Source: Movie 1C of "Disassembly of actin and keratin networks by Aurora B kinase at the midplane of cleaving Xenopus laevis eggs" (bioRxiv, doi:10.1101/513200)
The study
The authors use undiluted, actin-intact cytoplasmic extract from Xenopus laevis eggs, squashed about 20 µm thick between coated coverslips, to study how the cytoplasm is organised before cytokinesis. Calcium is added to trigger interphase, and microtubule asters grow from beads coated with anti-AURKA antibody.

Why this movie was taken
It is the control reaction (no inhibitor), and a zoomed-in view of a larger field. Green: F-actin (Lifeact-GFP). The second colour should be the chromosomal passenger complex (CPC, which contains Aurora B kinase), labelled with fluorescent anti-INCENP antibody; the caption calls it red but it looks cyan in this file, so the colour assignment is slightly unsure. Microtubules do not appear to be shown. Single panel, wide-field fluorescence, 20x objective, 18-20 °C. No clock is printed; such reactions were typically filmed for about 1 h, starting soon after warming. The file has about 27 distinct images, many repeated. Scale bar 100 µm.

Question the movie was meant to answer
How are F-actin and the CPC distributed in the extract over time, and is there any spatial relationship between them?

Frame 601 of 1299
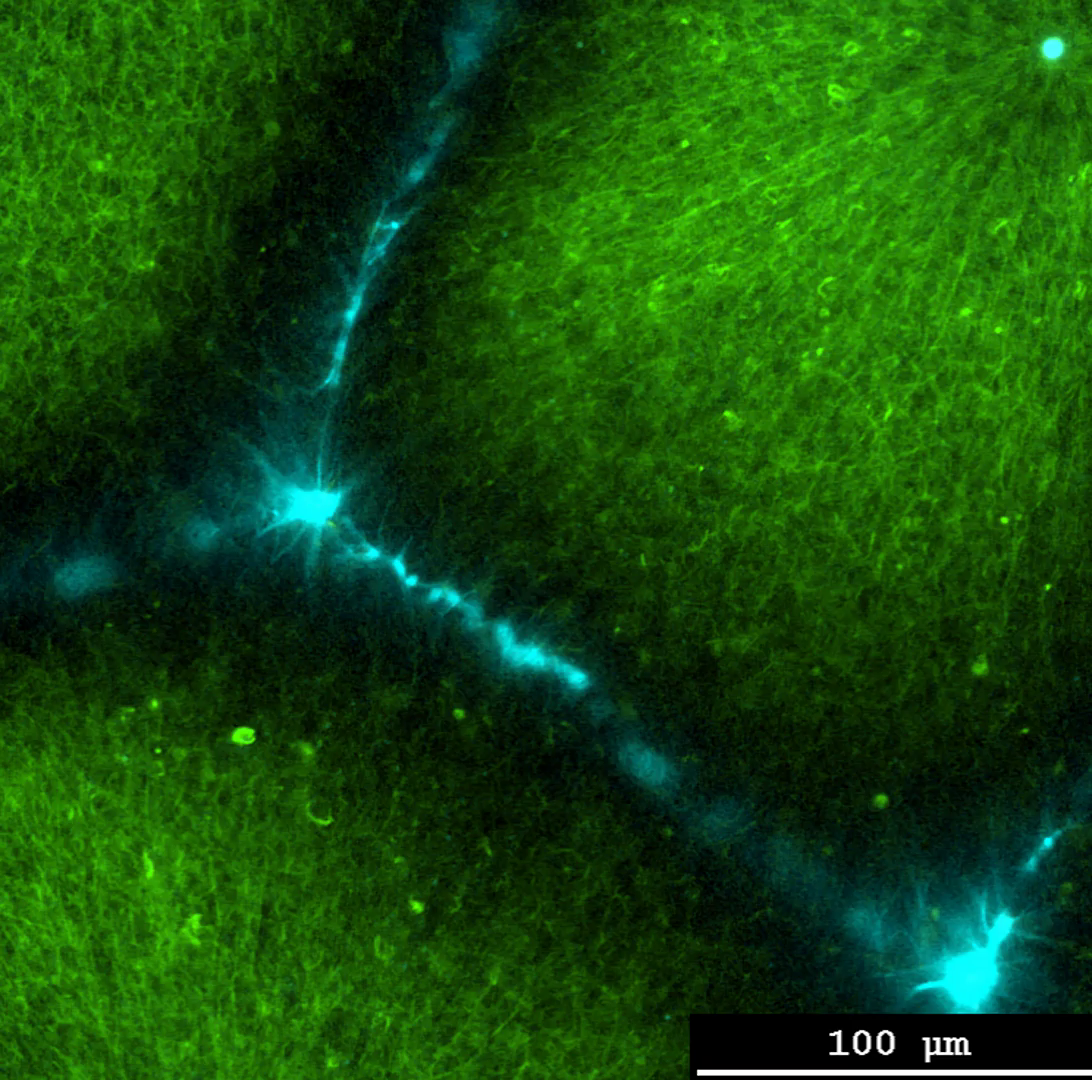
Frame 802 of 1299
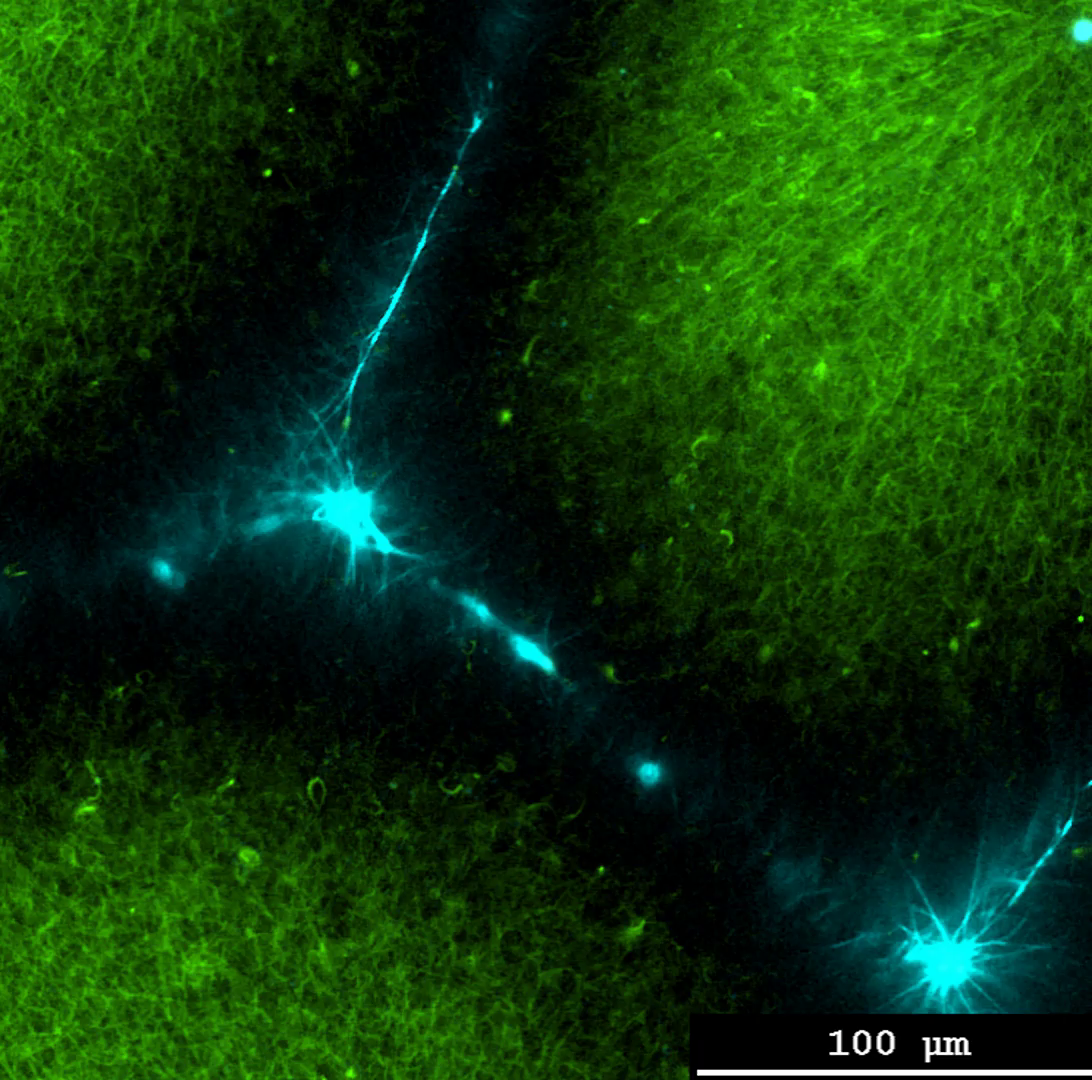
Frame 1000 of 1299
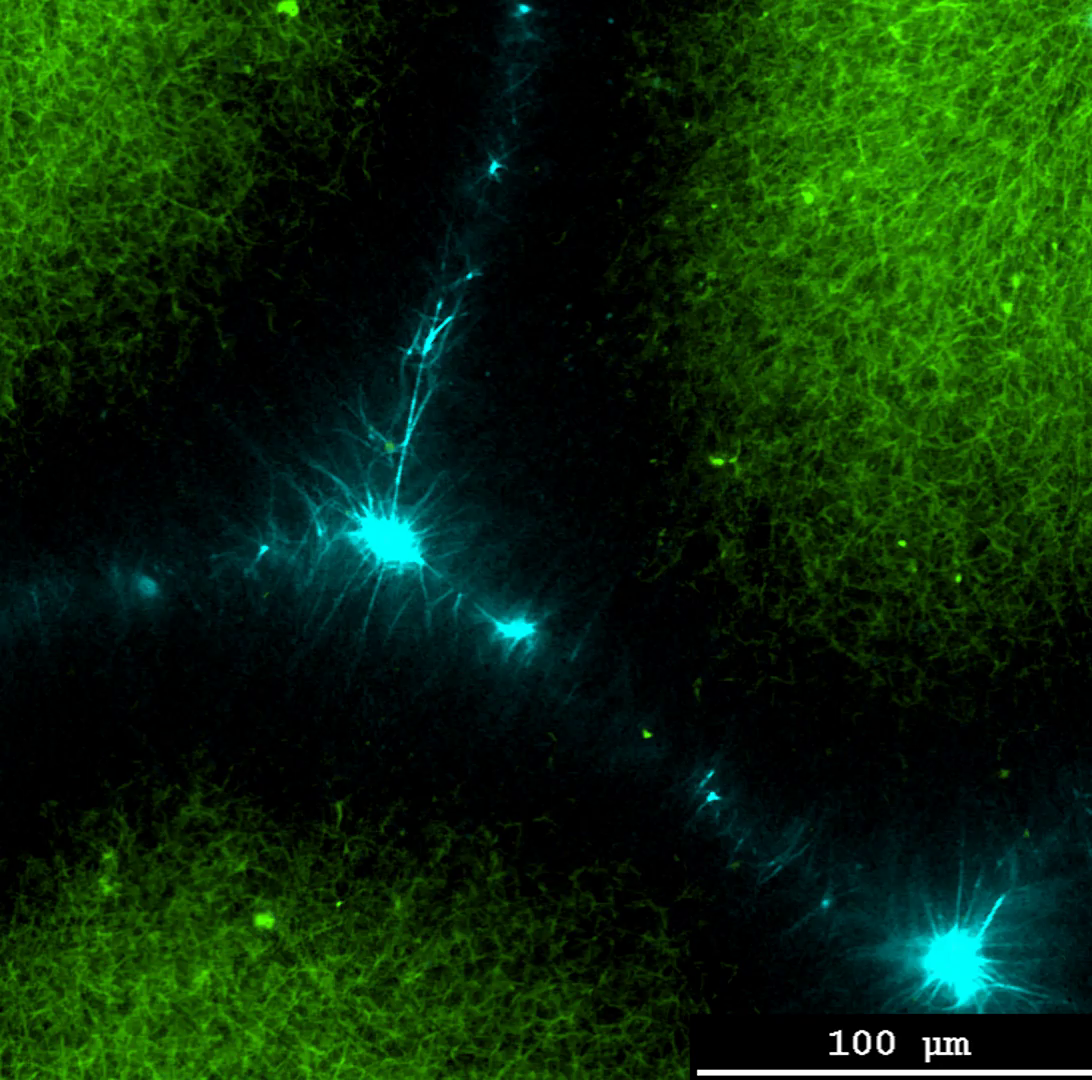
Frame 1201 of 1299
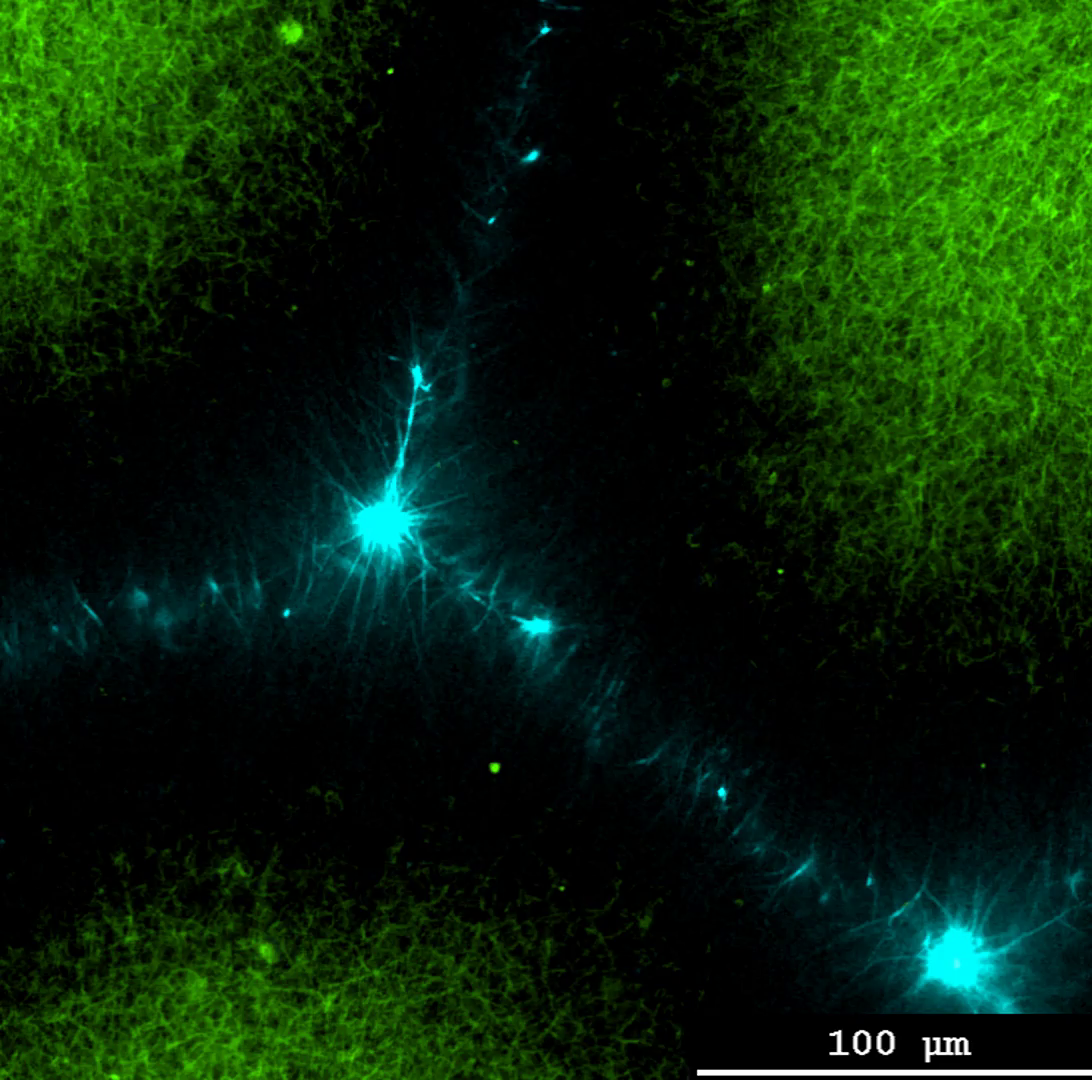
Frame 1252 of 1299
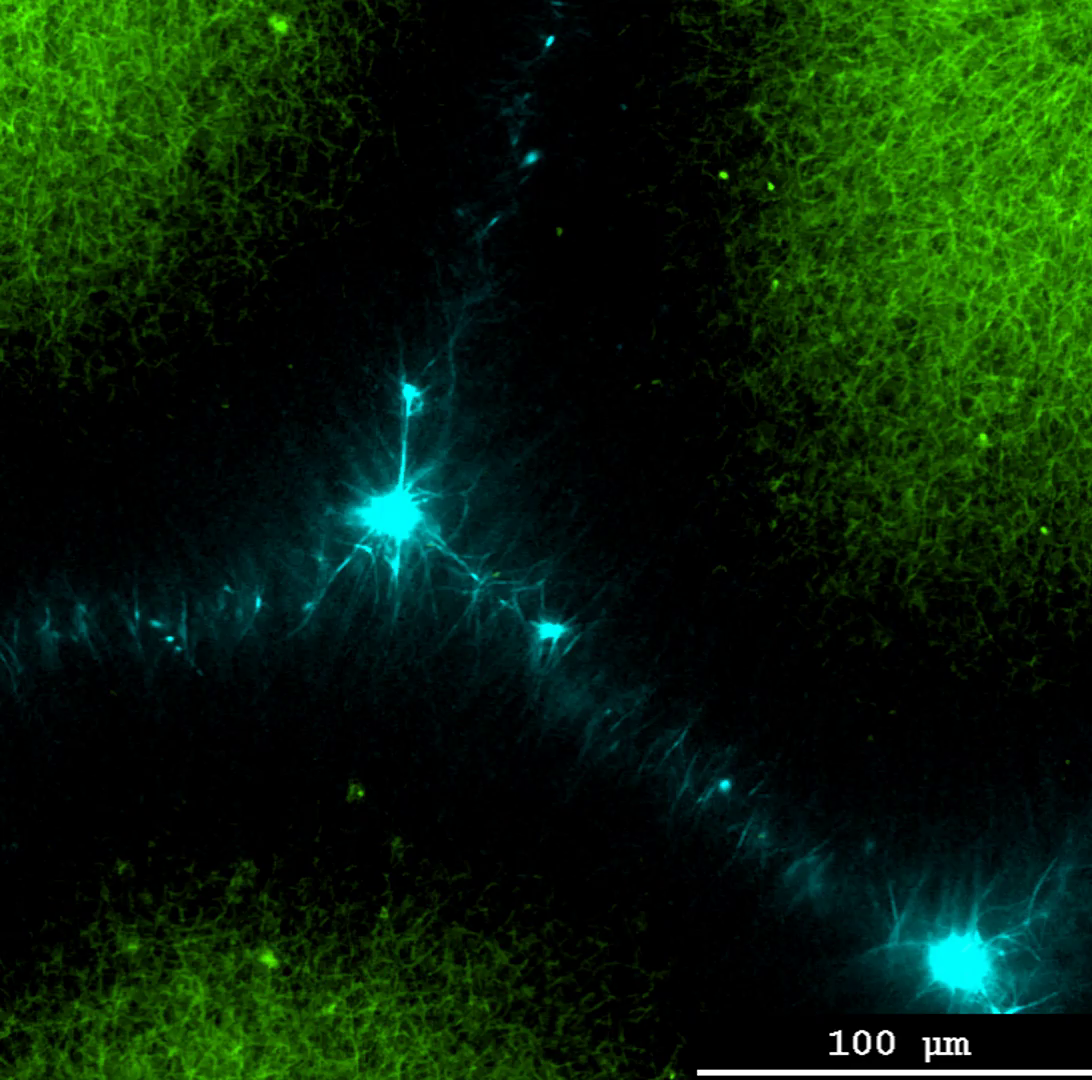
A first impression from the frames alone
The actin gap keeps widening by loss at its margins, far beyond CPC and after the CPC band becomes patchy. Frames, with measurements from the notes: gaps widen from about 55-80 to 100-145 µm while CPC condenses into sparse foci. The right and lower edges retreat by tens of micrometres while the mesh behind them moves only about 4-6 µm per interval. Contraction or translation alone should move mesh and edge together. Inference: disassembly acts at a moving front tens of micrometres from concentrated CPC, through a spreading or long-lived signal, depleted actin regulators, or weak CPC below display black. That the clearing outlasts a dense CPC band is not explained by the background.

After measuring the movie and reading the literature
Actin gaps between asters widen mostly by loss
In one frog egg extract reaction, two of three actin islands shrink mainly because their mesh disappears at the edge rather than being pulled back; the outward spread of this loss is already described by the authors, and whether it outlasts the kinase-complex (CPC) signal cannot be shown from these movies.

What cannot be said comes first. The tests that would show clearing outlasting its signal, adding an AURKB inhibitor after the gap opens and measuring unscaled CPC, cannot be run here. What can be measured does not favour it: CPC summed across the gap halves or more at only 2 of 7 boundaries, where background falls almost as much, and is still at its maximum at the end in 2. All control measurements of boundaries come from one reaction.

What is seen is narrower. Interphase asters meet, recruit CPC along their boundary and lose F-actin there. The 26 distinct images match Movie 1A, placing the window at about 25-42 min. The upper-right and lower-left actin edges retreat about 70 µm. In the upper-right domain, fixed positions empty one after another beside a constant plateau, which dimming cannot produce. The check mattered, because barasertib footage dims enough to fake clearing under a threshold while showing no boundary gaps. The lower-left domain dims, so its distance is less secure.

Patch matching shows the mesh near these two margins moving 27-43% as fast as the edge, with the edge faster in 69-93% of patches across thresholds and cut-offs. So in 2 of 3 domains most retreat is net loss and the rest is transport. The upper-left domain, facing the same CPC line, hardly retreats and does not show this. The upper-right front slows with time.

In Movie 1A, 7 of 7 boundaries widen, to 98-194 µm. At the last frame the actin edges have almost no CPC above background at 7 of 7, but weak CPC below detection remains possible, and the haze widens at several boundaries.

The main event is in the source paper: loss starts at the CPC line and spreads outward over tens of µm in tens of minutes, leaving gaps about 100 µm wide (Figure 1A). The authors propose a diffusing AURKB-modified regulator and auto-amplifying CPC bundles, with bead zones reaching 40 µm without microtubules and far more with them. Figures 2 and 3 add no actin edge or mesh tracking. A later preprint reports that myosin-II inhibition leaves midplane depletion intact, in line with loss.

What is left as new is the split between loss and transport in two domains. The best reading is a spreading AURKB signal fed by CPC bundles and nodes; cause and mechanism at the moving edge are untested. A stored, CPC-independent signal is possible but unlikely on this evidence.

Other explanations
Percentages can overlap, since causes can combine.
1. Weak CPC on microtubules reaching toward the front (the authors' auto-amplification), about 25% as main cause. FOR: CPC haze inside the gap widens at several boundaries (mid-bot 38 to 73, bot-right 62 to 102, top-bot 26 to 95 µm), and total gap CPC is still maximal at the end in 2 of 7. AGAINST: haze stays about 14-33 µm at top-mid and mid-right while gaps go from 19 to about 100 µm, and red at the actin edges is only 0.7-2.0 grey levels above background at 7 of 7 boundaries in the last frame. CPC below detection is not excluded.
2. Contraction or transport alone, under 10% as main cause in UR and LL. FOR: mesh does move inward. AGAINST: it accounts for 27-43% of edge motion; in a later preprint myosin-II inhibition did not affect midplane actin depletion. Matching can miss fast or turned-over margin mesh. For UL neither loss nor transport is resolved.
3. Long-lived or self-sustaining phosphorylation independent of present CPC, about 7%. Deceleration is unlike a constant-speed trigger wave.
4. Depleted regulator, or competition for subunits or Lifeact, about 10%. Two islands brighten (UR 102 to 137, UL 70 to 139) but LL dims, and display normalisation is unknown.
5. Bleaching or clipping, under 3% for the UR retreat. Barasertib footage dims (p90 164 to 82) and by threshold 'clears' 28-41% of area without gaps; sequential emptying beside a constant plateau rules this out for UR, less firmly for LL.

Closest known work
Nearest: the source, 10.1101/513200 (opened). Same outward spread, gap scale, AURKB dependence and reaction-diffusion idea. Left as new: only the split of edge retreat into loss and transport, in 2 of 3 domains.
PMC13640693 (opened in part): midplane F-actin gap widens past 100 µm; partial or timed AURKB inhibition prevents depletion; myosin-II inhibition slows flows but not depletion. Supports loss without contraction; different (cycling) extract; no late upkeep test in the parts read.
PMC7759381 (passages): local actin disassembly at CPC zones and co-movement of asters with actin; no receding front in the passages read.
PMC4798973 (passages): Aurora B bistability, hysteresis and constant-speed spread; not actin.
PMC12516129: abstract only.

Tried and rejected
The first version said the line CPC fell clearly at two boundaries; after integrating across the gap and checking background that is not kept as evidence of persistence. Cleared-area fraction rejected: it also rises in dimming barasertib footage. Median ridge-to-edge distance set aside: few early ridge pixels, nodes bias it. CPC sum in the main movie not used as dose: background falls 24 to 0. A possible bias from discarding jumps over 6 µm was tested and changes little. Constant-speed wave disfavoured, though geometry could also slow a front. Movies 2B, 3A-C, 4 and 5 not opened.

